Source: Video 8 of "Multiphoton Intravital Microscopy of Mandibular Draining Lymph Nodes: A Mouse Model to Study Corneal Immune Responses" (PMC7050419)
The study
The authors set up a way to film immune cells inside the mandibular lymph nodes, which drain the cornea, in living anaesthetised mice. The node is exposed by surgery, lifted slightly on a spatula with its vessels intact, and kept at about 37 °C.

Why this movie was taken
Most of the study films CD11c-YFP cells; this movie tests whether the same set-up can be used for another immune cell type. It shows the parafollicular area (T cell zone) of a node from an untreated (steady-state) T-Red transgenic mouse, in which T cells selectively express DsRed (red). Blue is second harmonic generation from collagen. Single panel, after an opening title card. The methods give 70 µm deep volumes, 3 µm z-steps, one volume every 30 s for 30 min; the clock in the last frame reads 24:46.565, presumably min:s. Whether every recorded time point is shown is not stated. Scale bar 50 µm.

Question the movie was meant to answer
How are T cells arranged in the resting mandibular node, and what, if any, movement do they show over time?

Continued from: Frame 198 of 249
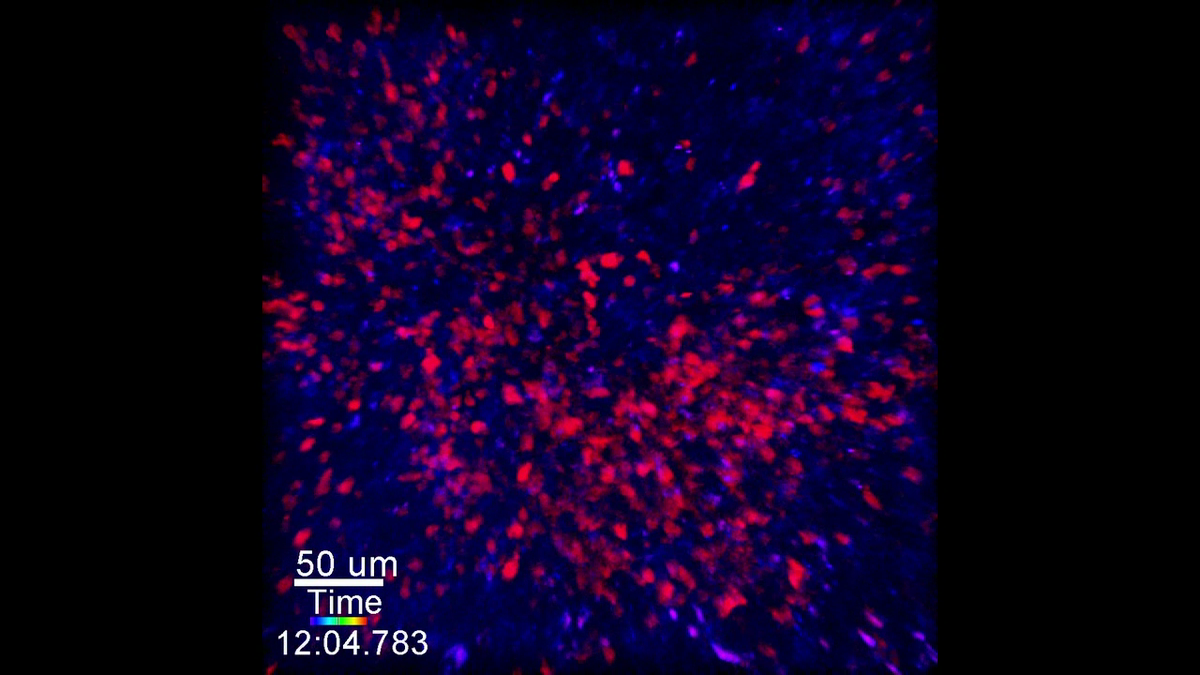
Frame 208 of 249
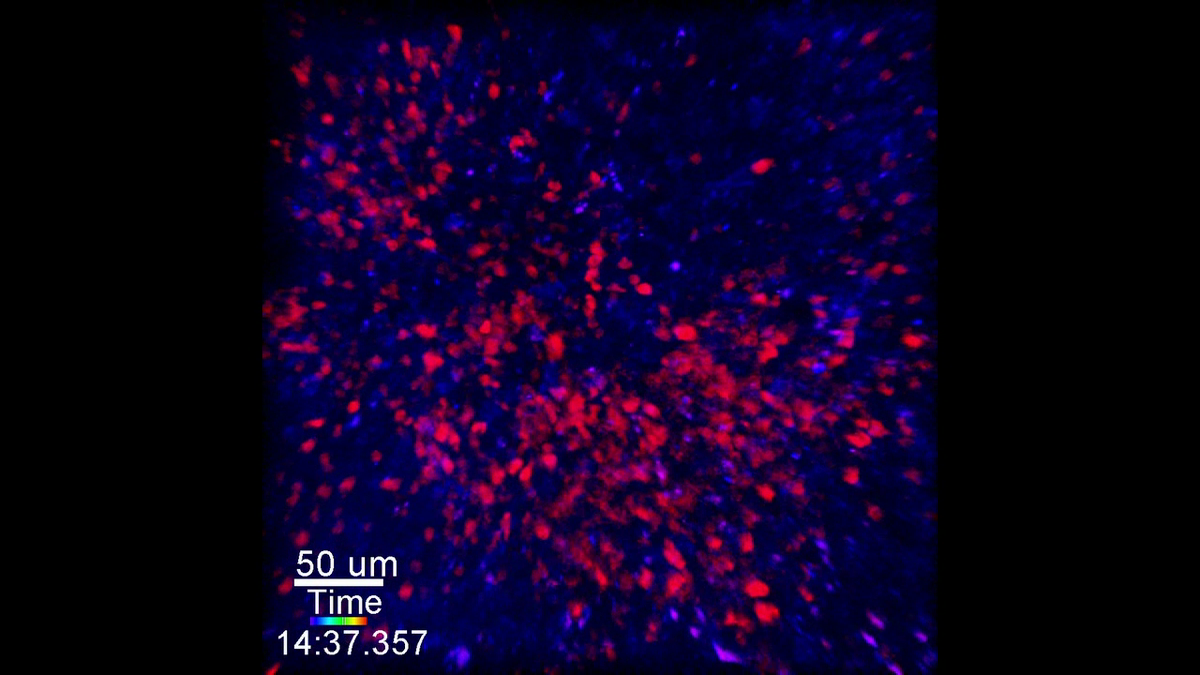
T cells keep crawling independently while the compartment holds; collagen specks near the small gap and in the T cell-poor area stay almost fixed, so these rearrangements are not lateral drift. The tailed T cell reverses. By 12:42 its broad body has shifted to the end that had reached back, with a thin tail now trailing where the body used to be; the tail is still out at 13:20 and gone by 13:59. The cell goes about 8–9 µm back over its own path, averaging under 4 µm per minute, then barely changes by 14:37. Naive T cells tracked in other lymph nodes rarely turn straight back (PMC10672806), so this cell may be probing a local obstacle or contact.

Beside the gap, the T cells across its upper edge disperse, while those along one side persist and extend as a broken row about 40 µm long. This repeated alignment suggests a shared linear track, perhaps a reticular fibre or vessel wall, though unlabelled.

Within the dense band, a cell-poor pocket seen at 13:20 becomes indistinct, and bright groups break into different arrangements. Local exchange explains this, but movement through depth probably contributes: one T cell beside the band brightens almost in place. No swarm forms.

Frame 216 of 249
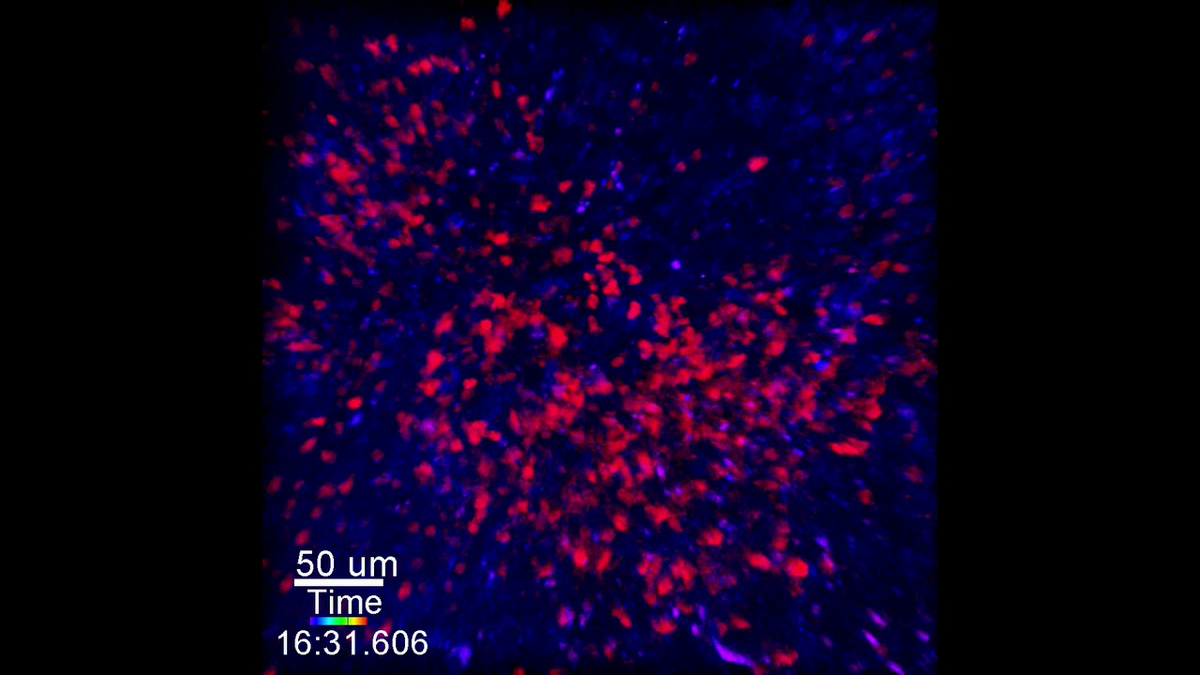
T cells keep migrating individually, and one now reaches the textbook speed for lymph node T cells. Near the lower edge of the dense band, this bright cell advances in all three 38 s steps away from the band, covering roughly 25 µm by 16:31. That is about 13 µm per minute, while nearby collagen strands hold position, so my slow tailed cell was not representative of the population.

A short distance behind it, several T cells surround a dark centre by 15:15, pack more brightly together at 15:53 and partly loosen by 16:31. The ring is about 30 µm across. They may be scanning an unlabelled dendritic cell or passing around a small vessel, though overlap in depth could also draw it; this is too brief to call arrest.

Beside the small gap, the upper part of the broken row scatters into a loose group, but two of its T cells keep their places, dimmer than before. The row therefore mixes passing cells with stationary ones. Other T cells move into the gap's upper side and fill in the band's edge facing it, narrowing the clear space by about a third, while the T cell-poor area persists.

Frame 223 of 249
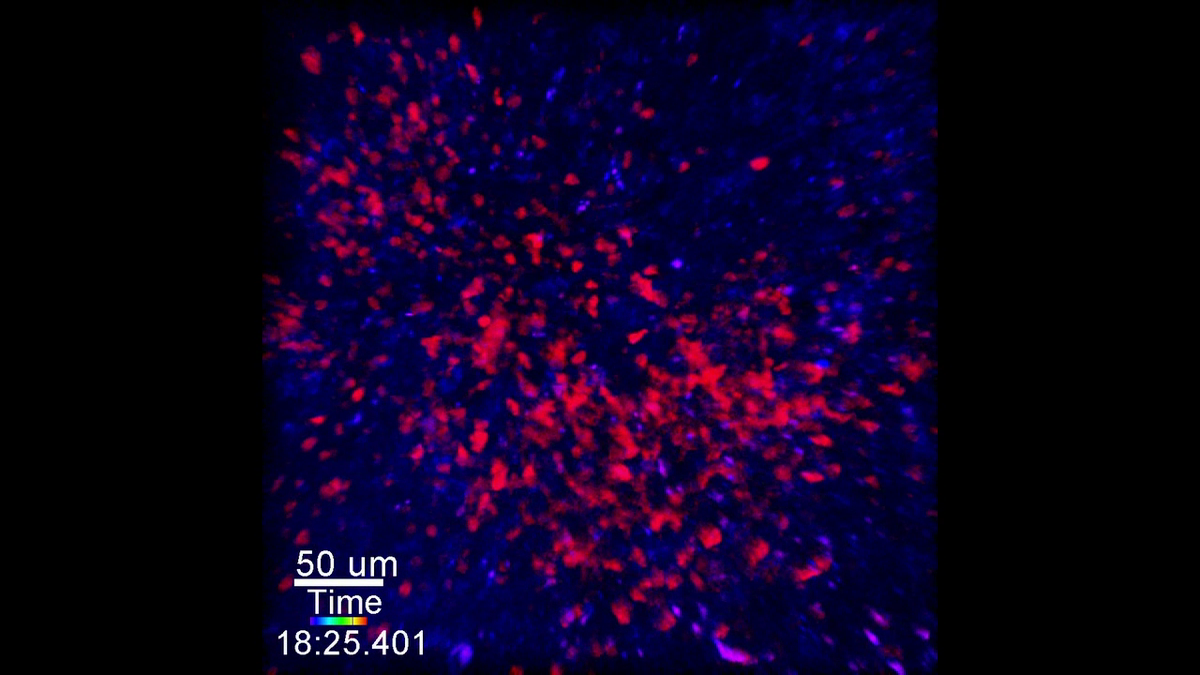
T cells keep migrating one by one, and a cell in the small gap shows the move-and-pause rhythm within one interval. Starting compact near the gap's upper side at 16:31, it lengthens along its path at 17:09 and has gone about 15 µm by 17:47, roughly 12 µm per minute. It then nearly stops while its outline becomes pointed. The collagen speck nearby holds position, so this is crawling. Its path enters the apparent gap, so that space may be partly crossable stroma rather than only a vessel lumen, though it could be passing above or below.

The contrast is the formerly tailed cell, now compact in the T cell-poor area: it has stayed put here, moving less than 2 µm, so the same tissue holds fast and halted T cells at once.

The loose group beside the gap breaks up. Several T cells briefly line up across it at 17:47, and by 18:25 a short elongated group remains where the stationary members of the row were. The ring I noted near the band's lower edge is no longer recognisable, which argues against lasting arrest around a dendritic cell there. Bright groups along the band regroup, with depth overlap probably contributing, while the overall compartment persists.

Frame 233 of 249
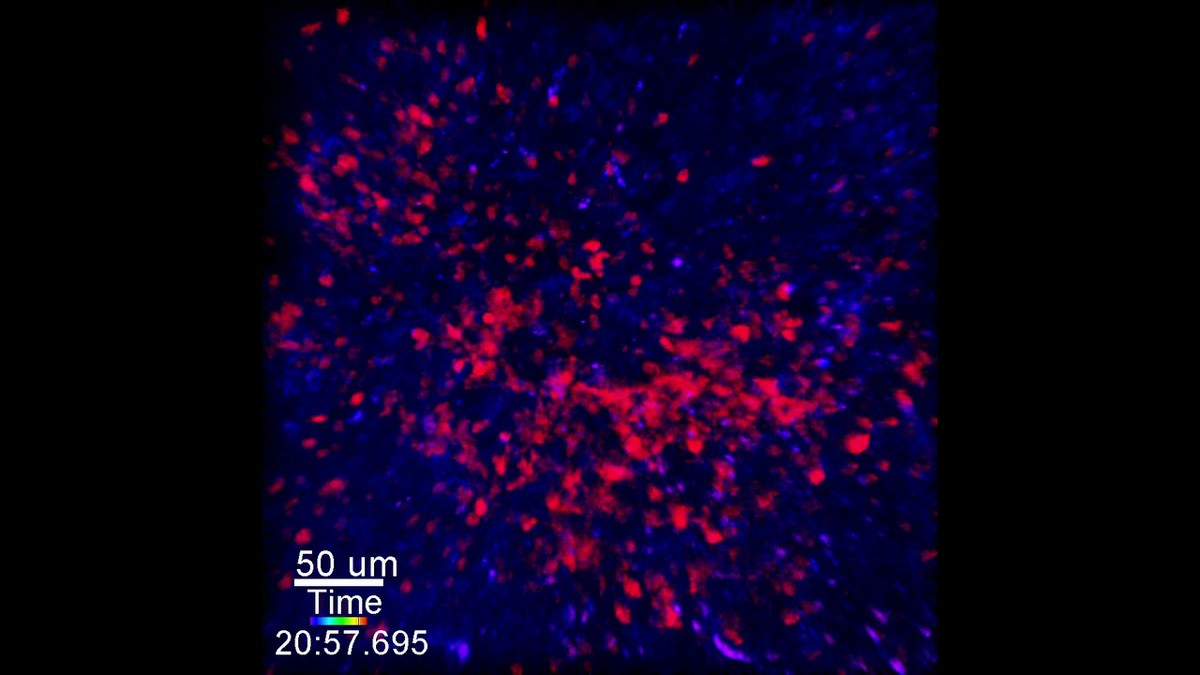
T cells keep redistributing locally, and here they empty part of the small gap above the dense band. The cell that paused in the gap shifts slightly and is gone from there by 20:57. Several others along the gap's lower side also leave or pass out of view, so the clear space widens from about 30 to 45–50 µm across, roughly the size it had around 14:37. T cells then form a nearly continuous edge below it, mostly in the last step. Collagen specks nearby hold position, ruling out sideways drift, though a small depth shift may contribute. The gap is thus a lasting feature that T cells briefly intrude upon, consistent with a vessel or stromal structure, while local traffic redraws its border. Two dim T cells of the earlier row still hold their places along one side.

Motility stays uneven. On the sparser side, what is probably one T cell moves about 15–18 µm outward, mainly after 19:41, while the compact cell in the T cell-poor area flattens almost in place. Bright rounded cells below the band stand out at 19:41 but have regrouped or faded by 20:19, so they are no lasting cluster.

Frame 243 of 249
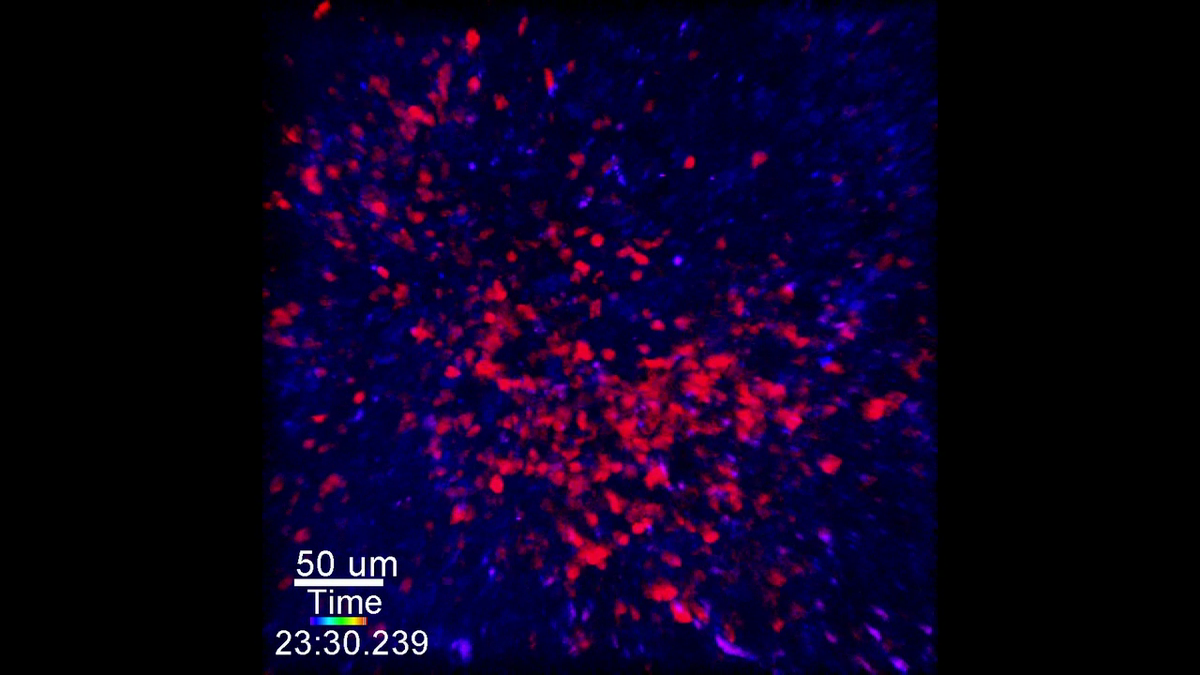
T cells keep crawling past one another and partly refill the small gap they had just cleared. The continuous edge below it breaks up by 21:35. Rounded cells stand along the gap's lower side at 22:13, and by 23:30 several occupy its lower part. The edge I described was therefore a passing alignment rather than a fixed boundary. Collagen specks by the gap and in the T cell-poor area stay nearly fixed, so sideways drift cannot explain this, though cells may also enter from other depths.

Below the band, T cells form a ring about 45–50 µm across around one central T cell at 22:13, and it has broken up by 22:52. Chance overlap or brief contacts around unlabelled stroma or a dendritic cell could produce it, but it is too short-lived to suggest sustained, antigen-driven arrest.

At the band's outer end, what is probably one T cell travels about 25 µm and ends elongated, averaging roughly 10 µm per minute. In the T cell-poor area, the flattened cell rounds up almost in place, so motility remains uneven.

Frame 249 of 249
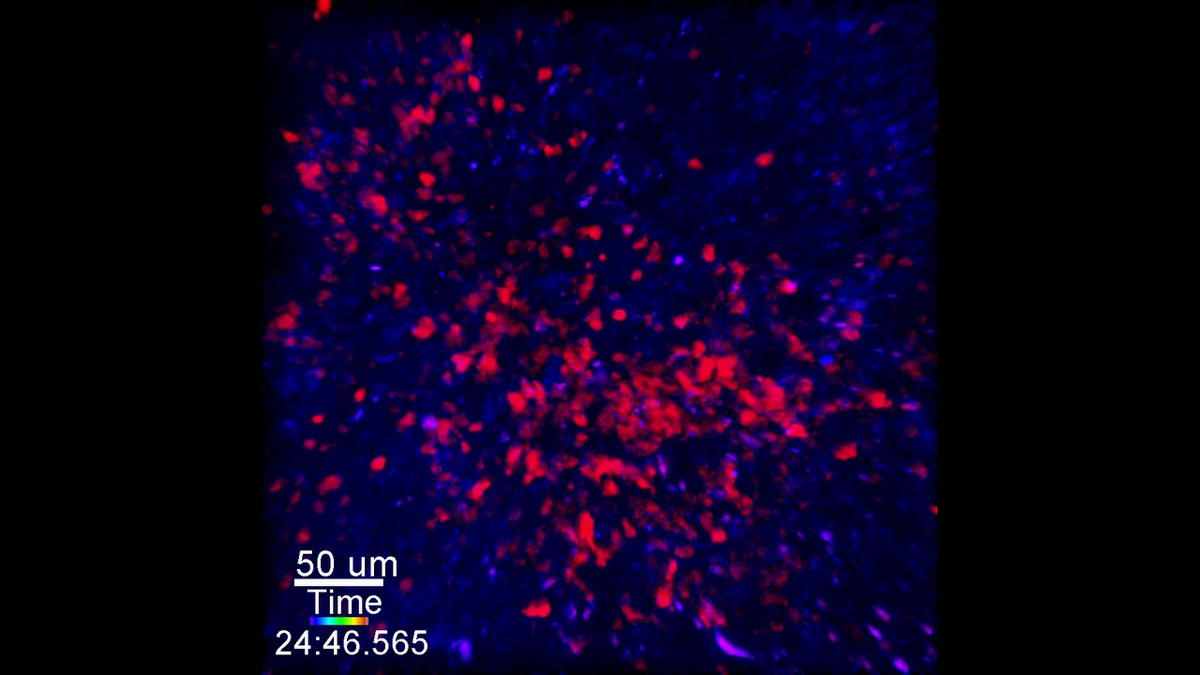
T cells are still migrating one by one in the last volumes. Just outside the band's outer end, one T cell advances over both steps, about 11 µm by 24:46 (roughly 9 µm per minute), lengthening at 24:08 as it goes. The elongated T cell that had arrived nearby shortens and makes little further progress. Below the band, a bright clump gives way by 24:46 to an elongated T cell with a thin, bent tail, though neighbours may contribute. Within the band, T cells gather into a rounded group and a cell-poor strip opens beneath it. Collagen specks stay fixed, so sideways drift is not the cause, but depth overlap may exaggerate the grouping.

Over nearly 25 minutes, the resting node keeps a dense T cell band and a T cell-poor area while many individuals move, pause and turn over locally. There is no swarm, but not every pause is brief: the formerly tailed cell has stayed put in the T cell-poor area since about 14:00, nearly 11 minutes, while others pass elsewhere at around 10 µm per minute. The whole still fits steady-state scanning, probably on an unlabelled reticular network. Antigen contacts, chemokine guidance and entry from vessels remain untested, and halted cells cannot be identified as naive, activated or damaged.

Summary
In the resting node, T cells crawl one by one inside a compartment that outlasts most local arrangements of them. From work in other nodes, such wandering along reticular fibres, partly driven by CCR7 ligands (PMC4865483), lets rare T cells scan many dendritic cells; none of those partners is labelled here. From 0:00 the T cells form a dense band, with sparser cells around it and a T cell-poor area beside it. Early shifts (to 1:17 and around 5:44–6:22) include tissue drift. Elsewhere, cells reshape and move while collagen stays put, showing active crawling. A tailed border cell crawls at about 4 µm per minute from 6:22, reverses around 12:04–12:42, then halts from about 14:00 to the end. Faster cells near the band and gap reach 12–13 µm per minute around 14:37–17:47. Most groups and rings dissolve within minutes, though part of a row beside the small gap stays put from about 12:04 to 20:57. The gap is partly filled around 15:15–19:41, clear again by 20:57 and partly refilled by 23:30. The band persists at 24:46, although DsRed fades throughout and fewer T cells are visible around it.

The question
The movie answers this partly. The arrangement is clear: a crowded, uneven band beside a T cell-poor area (frames 151, 161 and 249). It is also clear that T cells move actively in their own directions, with pauses and changes of shape (frames 176–186, 208–223 and 233–249), without lasting swarms. Motility is mixed: roughly one in nine separable T cell bodies stays within about 3–4 µm of its place for 5 minutes, far more than chance overlap would give. Speeds are less secure. They come from a few cells followed across 38 s steps in a crowded projection that hides movement in depth, so 4–13 µm per minute describes selected cells, not the population. The movie cannot identify follicles, guidance or dendritic-cell contacts. It shows one node from an untreated animal, with no challenged node for comparison.

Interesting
First, the area covered by visible T cells falls from about 28% to 8% of the field, fastest in the first six minutes and most at the margins. T cells that stay in place dim by about 2% per volume, to roughly half overall, while collagen specks followed the same way lose only about a sixth. Bleaching is therefore the likeliest main cause, with some change in depth around 6:22; emigration is neither shown nor excluded. Counting cells in 3D with a more photostable or photoconverted label would separate these.

Second, one T cell crawls, reverses and then stays put for nearly 11 minutes in the T cell-poor area. I am fairly confident it is one cell, because it is isolated and was followed through every volume. Naive T cells in other nodes rarely reverse and spend little time confined (PMC10672806), so it could be held by a contact, outside the usual network, or harmed by illumination. Dendritic-cell, stromal and viability labels would test this.

Third, the small gap keeps its place, and a row of T cells beside it includes members that hold position for about 9 minutes while others pass. A vessel or reticular fibre could organise both; confidence is low, because nothing there is labelled and depth overlap could mimic it. Labelling vessels and reticular cells would test it.

